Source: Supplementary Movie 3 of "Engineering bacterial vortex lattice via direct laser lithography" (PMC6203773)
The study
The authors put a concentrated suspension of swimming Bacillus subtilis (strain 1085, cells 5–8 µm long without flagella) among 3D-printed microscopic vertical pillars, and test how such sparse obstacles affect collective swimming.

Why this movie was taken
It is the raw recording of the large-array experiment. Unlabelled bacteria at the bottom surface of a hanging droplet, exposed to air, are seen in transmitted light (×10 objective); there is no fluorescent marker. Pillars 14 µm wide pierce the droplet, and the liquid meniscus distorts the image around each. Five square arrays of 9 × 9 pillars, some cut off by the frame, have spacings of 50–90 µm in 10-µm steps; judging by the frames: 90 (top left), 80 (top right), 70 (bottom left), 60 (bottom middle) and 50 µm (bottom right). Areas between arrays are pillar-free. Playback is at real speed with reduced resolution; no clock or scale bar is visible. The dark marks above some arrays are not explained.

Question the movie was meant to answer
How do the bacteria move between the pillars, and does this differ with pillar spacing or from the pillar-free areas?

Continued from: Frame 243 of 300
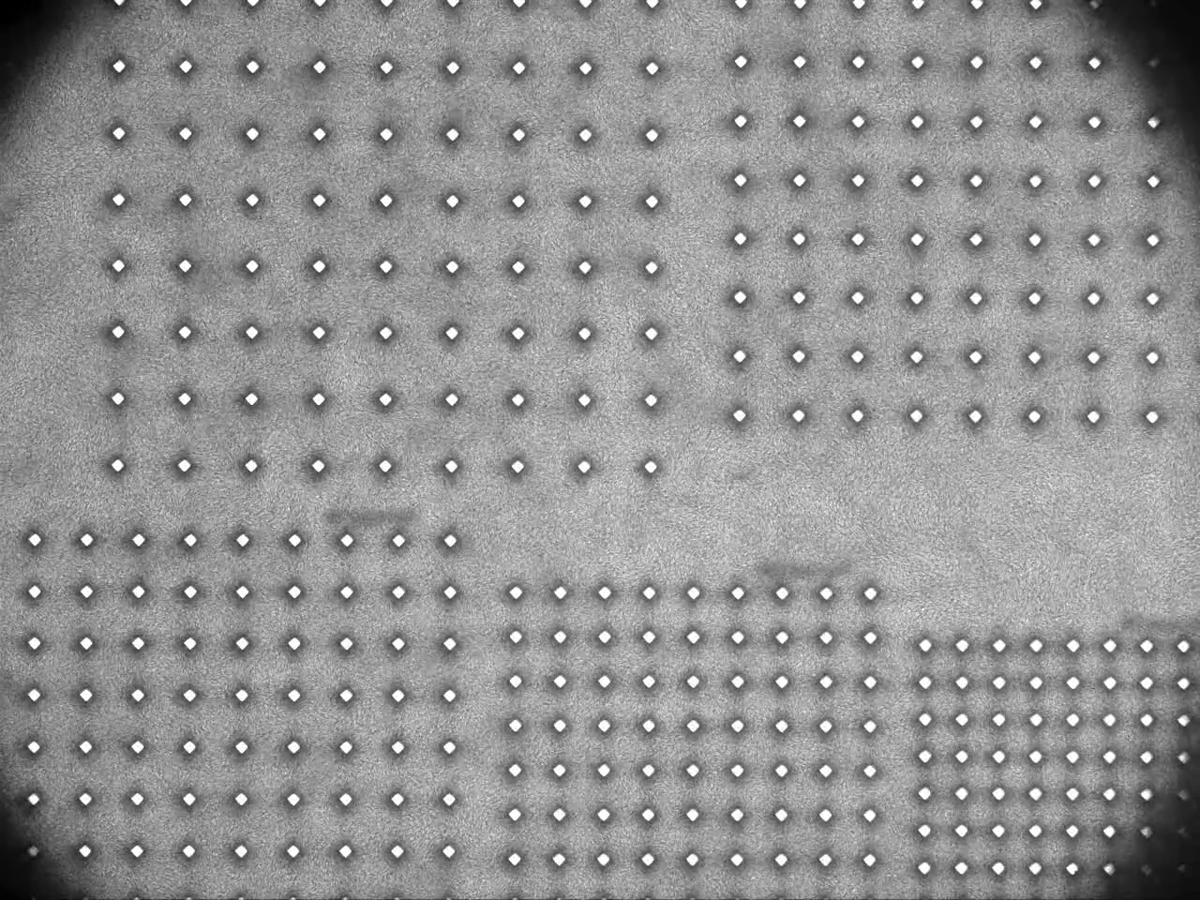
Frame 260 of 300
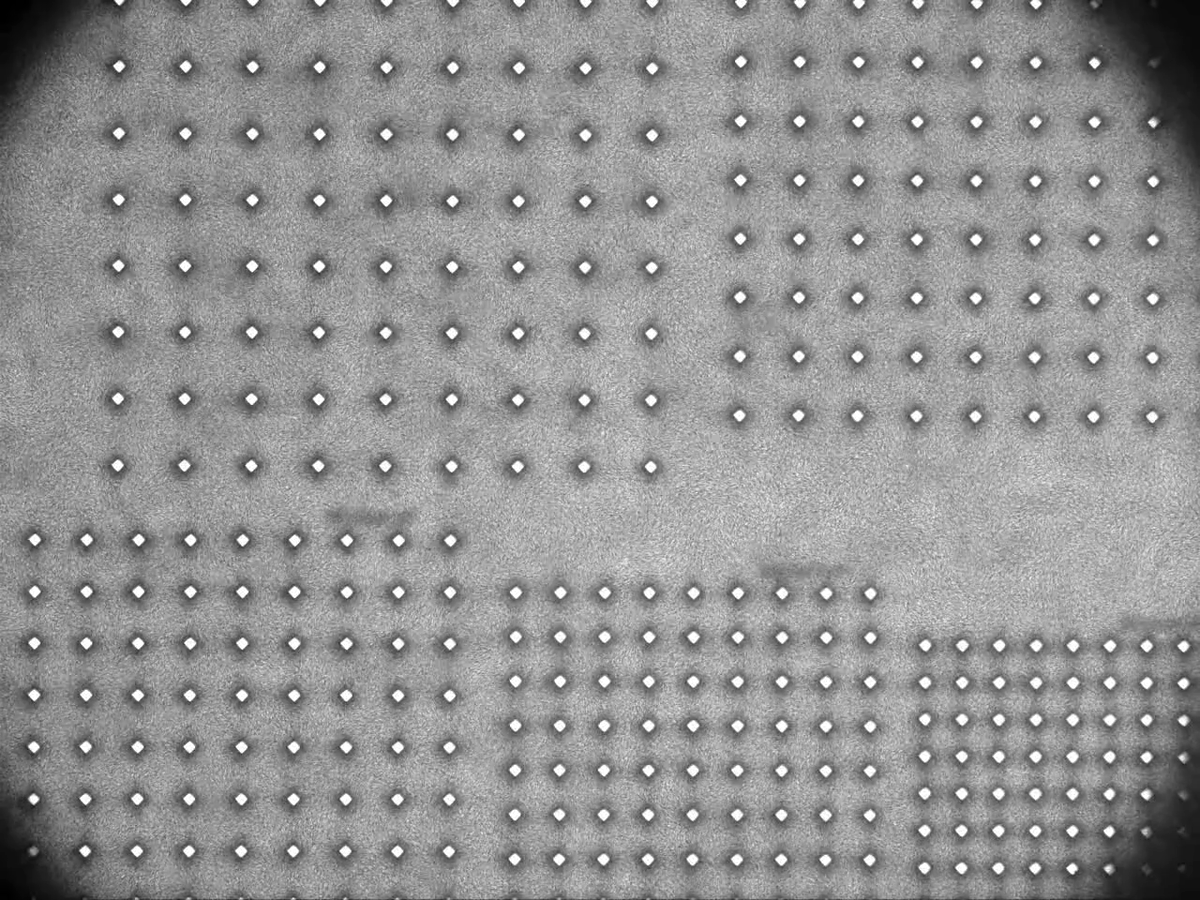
The bacteria carry one group from within a space toward the gap between two pillars in the 90 µm array. This faint patch first lies off the row line between four pillars. In the second half of the interval it shifts roughly 20 µm and ends as a band in the gap. The grain around it moves the same way by nearly the same distance, so the group is carried by the surface flow rather than being a fixed optical shadow or a clump at another depth.

Elsewhere in the same array, a second group becomes clearer beside a pillar, stays there through mid-interval, then pales. Weak flow near the pillar probably disperses it slowly, though tilting or sinking would look similar. The groups' different fates suggest that flow varies from space to space.

The streak below the 80 µm array has gone, so open-fluid groups still disperse quickly. Among the tighter pillars the whirls hold: 98% of neighbouring 70 µm spaces counter-rotate, with one corner space off the pattern, and 88% do so at 60 µm. The 80 and 90 µm arrays stand at 86% and 79%, better ordered than earlier.

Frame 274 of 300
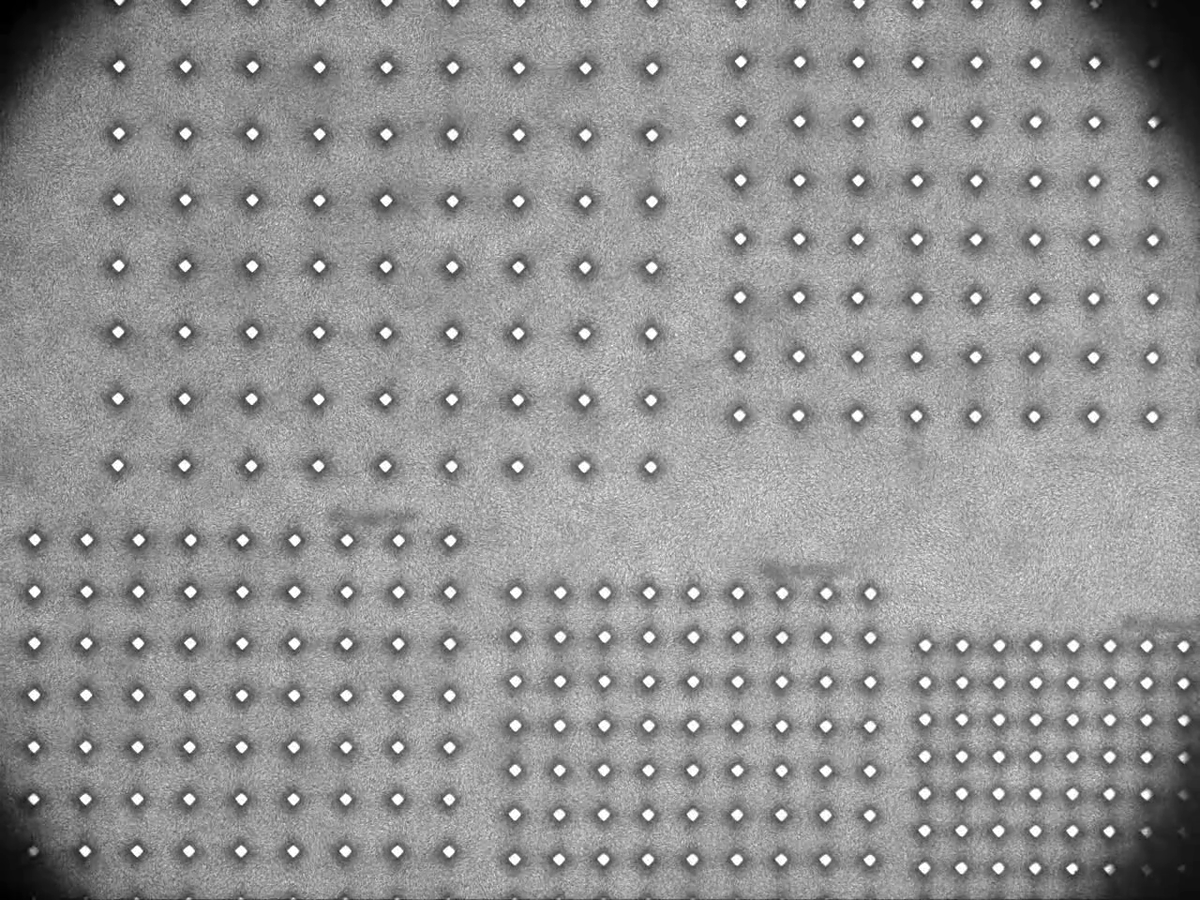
The bacteria assemble a new streak in the open fluid at the edge of the 80 µm array, just below one bottom-row pillar. It is barely distinct at first, then darkens into a narrow band a few tens of micrometres long, pointing away from the array. It is not made by flows meeting behind the pillar: the grain streams along the array's edge at about 2 µm per frame, and crosses the streak rather than converging on it. At this scale viscosity overwhelms inertia, so a pillar sheds no wake vortices either. A chance group of tilted rods is more likely.

In the same array's outermost column of spaces, a diffuse group stays close to the row line, where the flow is slow, about a quarter of that in the open fluid. The band in the 90 µm gap persists past mid-interval, then pales, probably dispersing as before.

The whirls are steady in the tighter arrays: 98% of neighbouring 70 µm spaces and 93% of 60 µm spaces counter-rotate, and no 70 µm space has strayed beyond one corner. At 80 and 90 µm it is 86% and 82%, the order in the 90 µm array having risen from about two thirds at the start.

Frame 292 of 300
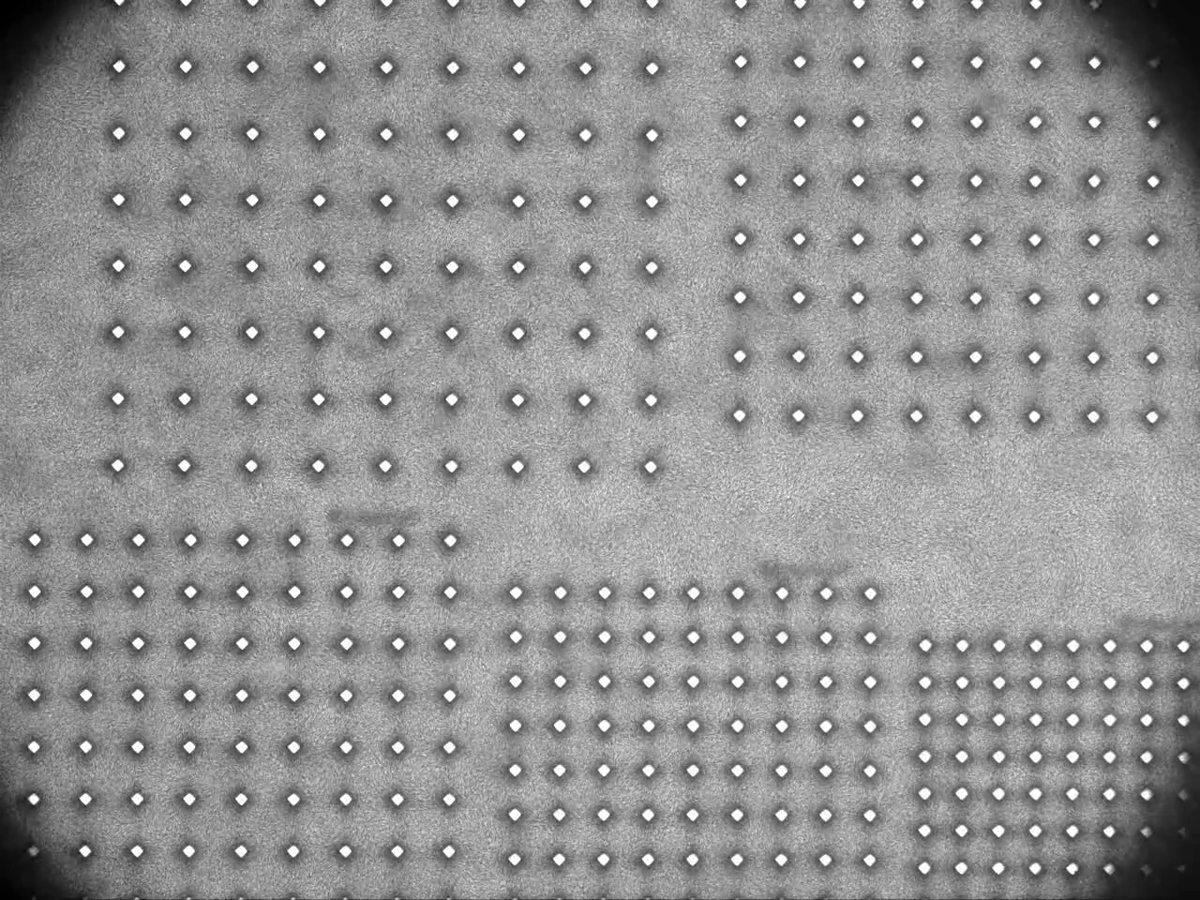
The bacteria below the 80 µm array lose their narrow streak without dispersing: it broadens into a diffuse patch that stays just below the same pillar. It creeps along the array's edge by only about half the distance that the surface grain travels past it, so it is not simply rods carried by that flow. A group deeper in the droplet, or a place where passing rods tilt, fits better. The group in the array's outermost column also stays, in slow fluid.

Elsewhere, groups come to lie in gaps between neighbouring pillars: one in the second-lowest visible row of the 80 µm array, and a fainter one in the outermost column of the 90 µm array. Because adjacent spaces mostly counter-rotate, cells from both stream along the line joining two pillars, and each pillar stands at the slow point where four whirls meet. Bands along these lines would suit that, although meniscus shading overlaps them and most gaps show none.

Motion within the tighter arrays shows the pattern most fully, with 98% of neighbouring spaces counter-rotating at 70 µm and 96% at 60 µm, against 82% at both 80 and 90 µm.

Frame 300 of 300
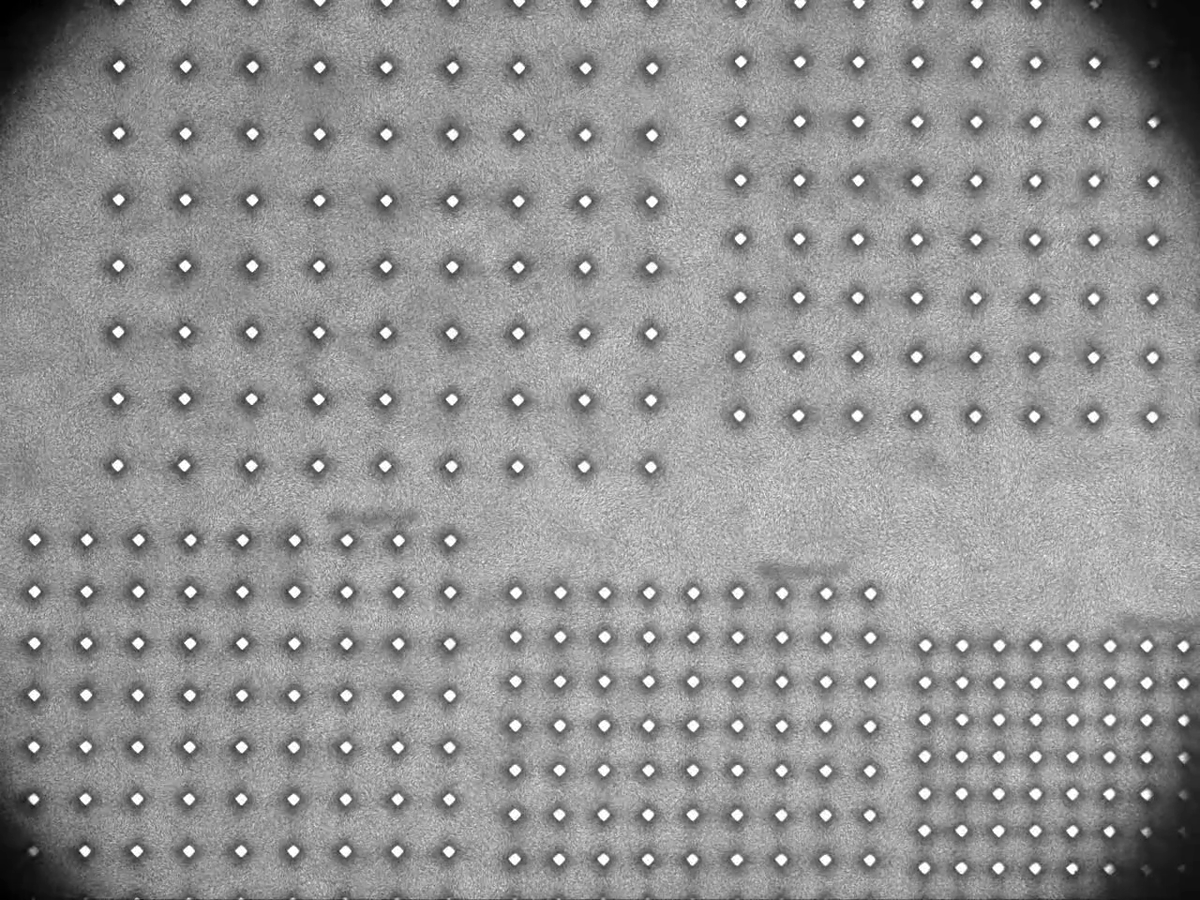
The movie ends with the bacteria remodelling their groups over whirls that keep their places. Among the 80 µm pillars, the band in the second-lowest row's gap stays, whereas the diffuse group in the outermost column pales. The fainter group in the 90 µm array's outer gap also fades, so the line between pillars does not reliably hold cells. Higher in the 80 µm array, a group along a row line spreads into the space below it, perhaps drawn in by local flow.

Below that array, the patch in open fluid persists and becomes slightly more compact, again without four pillars around it. Patches therefore remain a poor measure of ordering, and rotation a good one. Counter-rotating neighbours stand at 98% at 70 µm, 95% at 60, 83% at 80 and 74% at 90 µm. Nearly all 70 µm spaces turn as they did in the first frames, so the crowd has kept a pattern of alternating whirls far longer than whirls live in the open fluid, although its cells can swim between spaces at any time.

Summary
The bacteria form an active fluid. Each flagellated rod pushes liquid fore and aft; in other dense suspensions, collisions and shared flows align such rods into jets and whirls that soon break up. Pillars occupy little space but slow this flow and fix its whirls in place.

Followed from frame to frame, the grain shows most spaces between four pillars holding one whirl, with neighbouring whirls turning oppositely. This checkerboard is already present in frames 1–17 and lasts to frame 300 (about 10–12 seconds if recorded at ordinary video rates). It is nearest perfect at 70 µm, complete in frames 225–243 and most disturbed in 156–173, mainly near the edge facing open fluid. The 80 and 90 µm arrays become better ordered after about frame 225. In open fluid whirls form and die at no fixed place; one pair bent and carried a band of rods in frames 43–85. Density stayed nearly uniform, with faint patches tens of micrometres across forming and fading.

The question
The bacteria circulate between the pillars, and spacing matters. On average over the movie, 94% of neighbouring spaces counter-rotate at 70 µm, 91% at 60, 79% at 80 and 71% at 90 µm, against about 50% for equal squares in the pillar-free fluid. The 50 µm array gives roughly 80%, but its small spaces are the hardest to read. A hundred frames later, about 92% of 70 µm spaces turn the same way as before, 87% at 60, 74–76% at 50 and 80, 67% at 90, and only half in open fluid. In open fluid the turning reverses over about 65 µm and is nearly forgotten within 30–50 frames, so order is probably best where spacing matches the natural whirl size. The grain moves about half as fast among 90 µm pillars as in the open. Patches are a poor guide to this order, because a whirl turns cells without concentrating them, but as a whole their pattern fades faster in the open than among pillars.

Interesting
First, exceptions to the 70 µm checkerboard lie mostly in the outer rows and columns, and in frames 156–173 they spread to the second row. Turbulence outside may enter the array and reverse its border whirls; chance fluctuation of weaker whirls is the alternative. Screening the array with a solid wall, or varying the number of pillars, would test it.

Second, what a visible group does depends on the flow beneath it. Groups stayed in the cores of two steady 90 µm whirls (around frames 118–147 and 168–221) and in slow fluid beside a pillar (about 183–249), while most others drifted with the grain. One open-fluid patch (frames 274–298) lagged well behind, so it may lie deeper. These are few, hand-picked groups; fluorescent cells followed at several depths would test whether cores really retain them.

Third, the curved band in open fluid resembles the bending instability of aligned pusher swimmers, but it lay at the edge of a growing whirl and between two opposite ones, so flow alone could have bent it. Measuring rod orientation and velocity together would show which comes first.

